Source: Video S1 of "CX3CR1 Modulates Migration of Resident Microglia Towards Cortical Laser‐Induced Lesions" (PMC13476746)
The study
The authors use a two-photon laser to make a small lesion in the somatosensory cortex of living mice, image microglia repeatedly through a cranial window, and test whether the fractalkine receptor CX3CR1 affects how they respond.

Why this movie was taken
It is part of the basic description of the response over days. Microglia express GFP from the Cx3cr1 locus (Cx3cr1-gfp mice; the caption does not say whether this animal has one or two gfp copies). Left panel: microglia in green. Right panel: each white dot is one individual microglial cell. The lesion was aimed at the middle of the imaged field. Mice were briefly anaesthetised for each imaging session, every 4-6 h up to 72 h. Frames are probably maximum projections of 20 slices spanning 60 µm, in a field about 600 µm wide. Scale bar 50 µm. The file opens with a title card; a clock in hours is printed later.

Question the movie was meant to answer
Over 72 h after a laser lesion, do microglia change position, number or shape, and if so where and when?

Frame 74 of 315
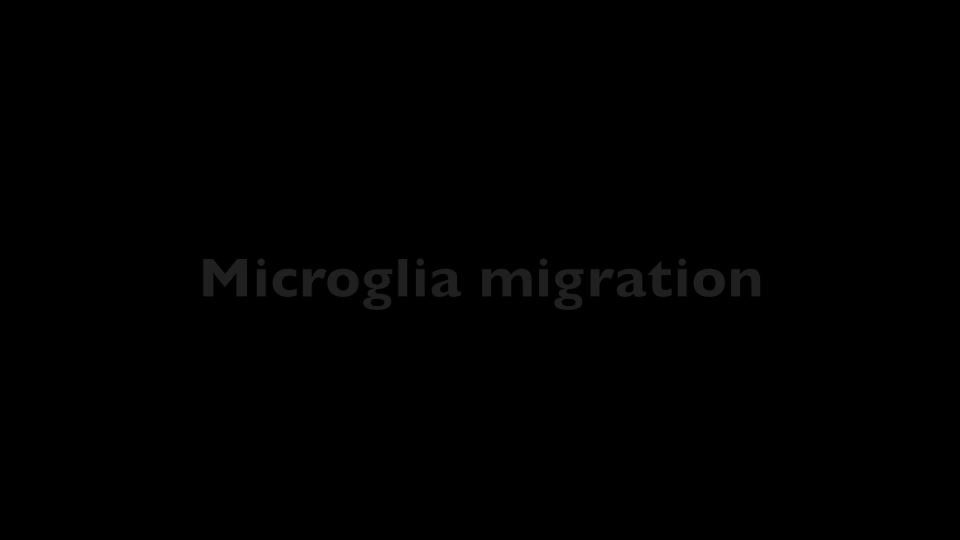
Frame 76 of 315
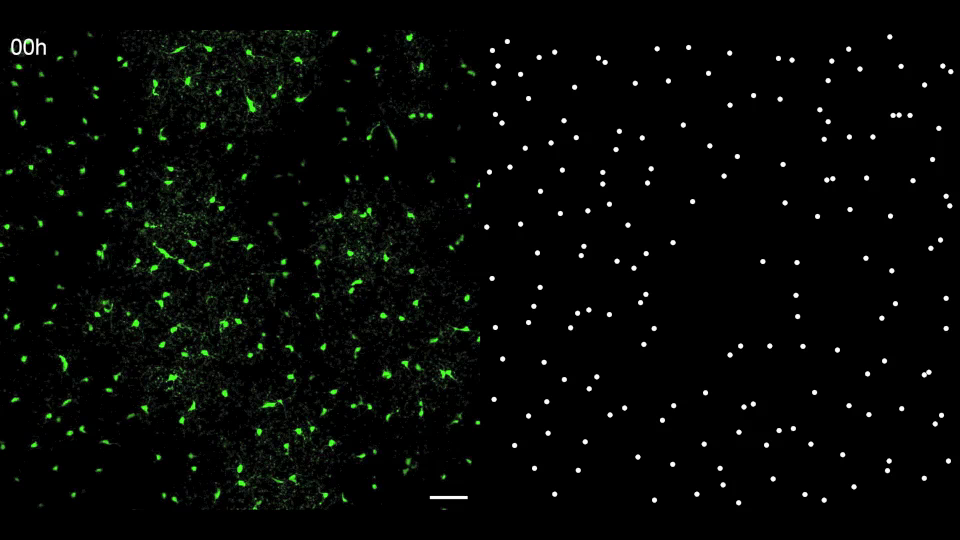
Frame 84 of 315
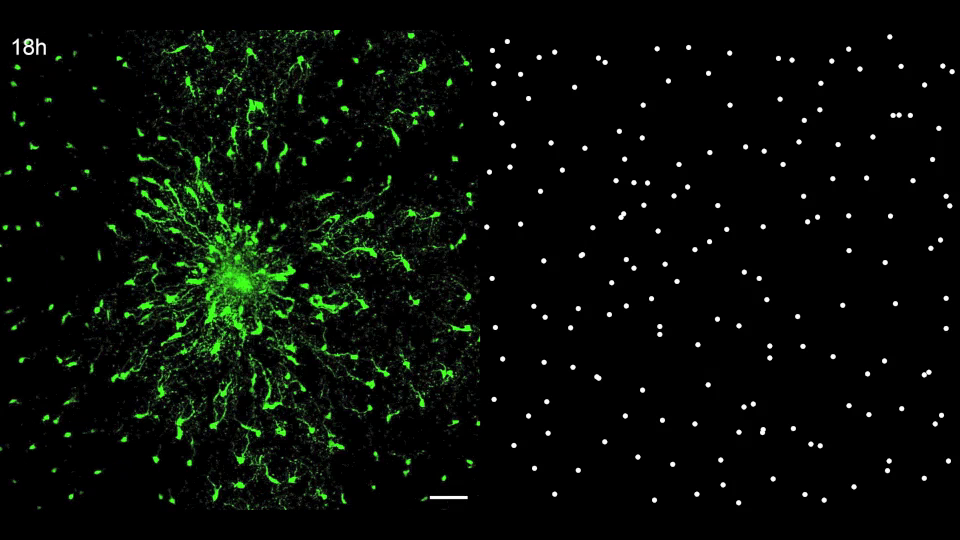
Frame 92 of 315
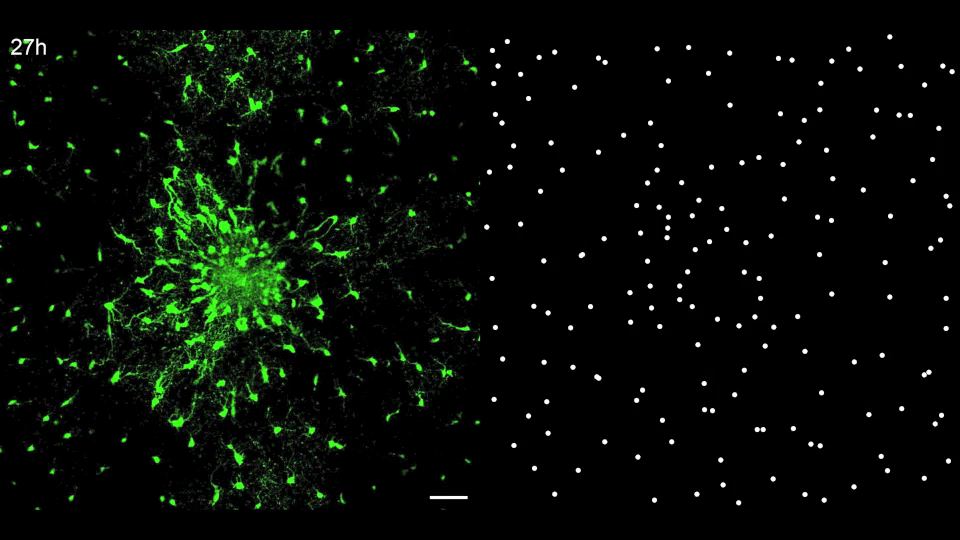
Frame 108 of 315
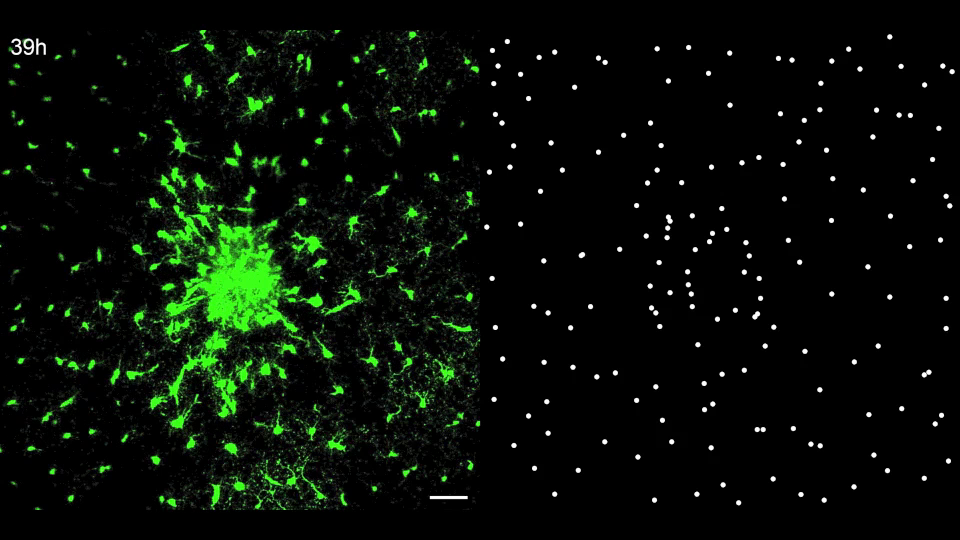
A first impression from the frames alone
The core fills with undotted GFP-positive bodies while the tracked cells stop around it. Frames: at 27-30h a rim of somata surrounds a dim, hazy centre. By 36h distinct inward-pointing bodies cover it, and by 39h it is nearly saturated, yet the central dot gap hardly closes and tracked cells within about 75 µm later hold position. Inference: the infill could be residents too crowded to track, cells from above or below, local daughters, or monocyte-derived cells, which can also carry Cx3cr1-driven GFP. Brightening explains part of it, but the bodies resolve before saturation. The origin of the densest population is therefore not given by the tracks.

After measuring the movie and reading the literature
Cell tracks stop short of the lesion core
In one movie of one mouse, the GFP-bright centre of a brain lesion fills in while the dots marking followed cells stay around it; many nearby cells were never dotted, so the tracks cannot say where the central cells came from.

After a laser lesion, microglia gather into a GFP-bright mass. The first reader saw the mass fill while the dots, each meant to be one microglial cell, stayed around it, and concluded that the tracks do not give the origin of the densest population. In this one movie that conclusion holds. Whether distinct new bodies arrive between 27 and 39 h cannot be decided.

What cannot be tested comes first. The file is one colour and one clipped projection, so cell origin and depth are out of reach. How much of the filling is display gain is also open: at 36 h the core stands at 1.18-1.38 of its 27 h value across seven gain references (1.40 raw), and at 39 h at 0.99-1.63 (1.66 raw). Growth by 36 h is real under all seven; the size of the later step is not known. Soma-sized blobs do not increase, but merging undermines that count.

The gap is firm. None of 165-169 dots comes within 25 µm of the centre at any of 20 times, and five lie inside 45 µm at 72 h. It partly reflects which cells were marked: at 0 h, 1 of 7-10 somata within 75 µm carries a dot at the two lower thresholds. At 24 h only 20-32% of 25-41 resolved somata there do, against 66-82% at 120-250 µm. So many undotted cells are present before the proposed infill.

The stop is also real. Parked coordinates alone would be weak evidence, but the image pattern in the rim shifts by at most about 1 µm per session after 24 h, with a test shift recovered. Fine structure in the core is correlated between successive sessions (0.66-0.76; rotated controls at most 0.26) but less so over 27-36 h (0.51). In-place brightening fits; some new arrivals would fit too.

The source paper shows the filled core and, without comment in the passages I read, an empty centre in its dots and tracks. The core here matches its usual lesion size. Its Ccr2 test as plotted covers tracked-cell motion, with similar numbers stated in the text; its divisions lie about 125 µm out. Neither plot inspects the core. The nearest other study I opened, on laser microbleeds, used chimeras and Ccr2-RFP and found nearly all responders resident.

I infer that undotted residents and their processes make up most of the core (about 0.7). A core of different origin has no positive support (0.08). What remains is a limit of the tracking, not new biology. Unsaturated z-planes at 24-36 h with Ccr2-RFP or P2RY12 labelling would settle it. The two other movies cannot test it.

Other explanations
1. Residents from above or below the 60 µm slab. For: the lesion is at 150 µm depth and accumulation is centred there (Fig 2b,c; Methods). Not excluded by a projection; overlaps with the best explanation. Material contribution about 0.5.
2. Local daughters. For: divisions occur. Against: the paper reports 1.8% dividing cells, at 40-49h and 123-136 µm from the lesion, 15 events in 12 mice, mostly later and farther out. But divisions in the unresolved core could not be scored. Main source 0.05.
3. Monocyte-derived cells. For: they can carry Cx3cr1-driven GFP; Ahn 2018 saw a few CCR2+ cells from 1-2 days. Against: Ahn found nearly all responders resident; the source found tracked migration unchanged in Ccr2-/- mice and states similar accumulating numbers. As plotted, Fig 5 does not count the core. Main source 0.07; a minor fraction is not excluded.
4. Display gain alone. Against: all seven references leave growth by 36h and 69h. For: at 39h they span 0.99-1.63, so part of that step may be gain. Sole cause 0.05.
5. Autofluorescent debris. An early bright ring at the lesion is seen in Video S2 and Fig 3a; it may add haze at 12-24h. Main cause of the later core 0.05.

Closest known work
Nearest opened: PMC6019563 (Ahn 2018, passages). Laser microhemorrhage about 100 µm across in mouse cortex, Cx3cr1-gfp two-photon. Same: radial inward migration, density within 100 µm rising for two days, proliferation from about 40h. Differs: vessel rupture, and origin tested with bone-marrow chimeras and Ccr2-RFP; nearly all responders resident, a small number blood-derived.
Source PMC13476746 (opened): same experiment; shows the filled core, tests Ccr2 and EdU, does not separate tracked rim from untracked core.
Abstract only: PMC8128074 (NG2-glia gather around and in a stab-wound core at 2-4 days), PMC12504527 (fate-mapped monocyte-derived macrophages persist after traumatic brain injury).
Left as new: only a limit of the tracking, i.e. the fraction of core-adjacent somata that carry a dot in this one movie. No new biology.

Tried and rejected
- "Most of the 27-39h filling is display gain": held at first from the distant-field p98 alone; withdrawn because seven references disagree (0.99-1.63 at 39h).
- Dot immobility as sole evidence of a stop: distant dots are also identical to <0.4 µm in 95-100% of intervals after 24h, so coordinates are partly parked. The pixel-shift test supports a true stop.
- Coherent inward march of the rim into the core after 24h: median shift 0 to -1 µm per session, none seen. Single cells moving in are not excluded.
- Blob counts as a test of new bodies: fail after merging and clipping.
- Radial alignment of core streaks: not above controls, and unusable after 42h.
- Strong claim of undotted cells at 30h: matched share rises to 55% at the loosest settings, so the claim rests on 0h and 24h.
- Appear/disappear events in my dot linking: probably swaps and overlapping dots, the total being constant.
- Scale: 50 µm bar = 38 px gives a 632 µm field against 600 stated, about 5% uncertainty.

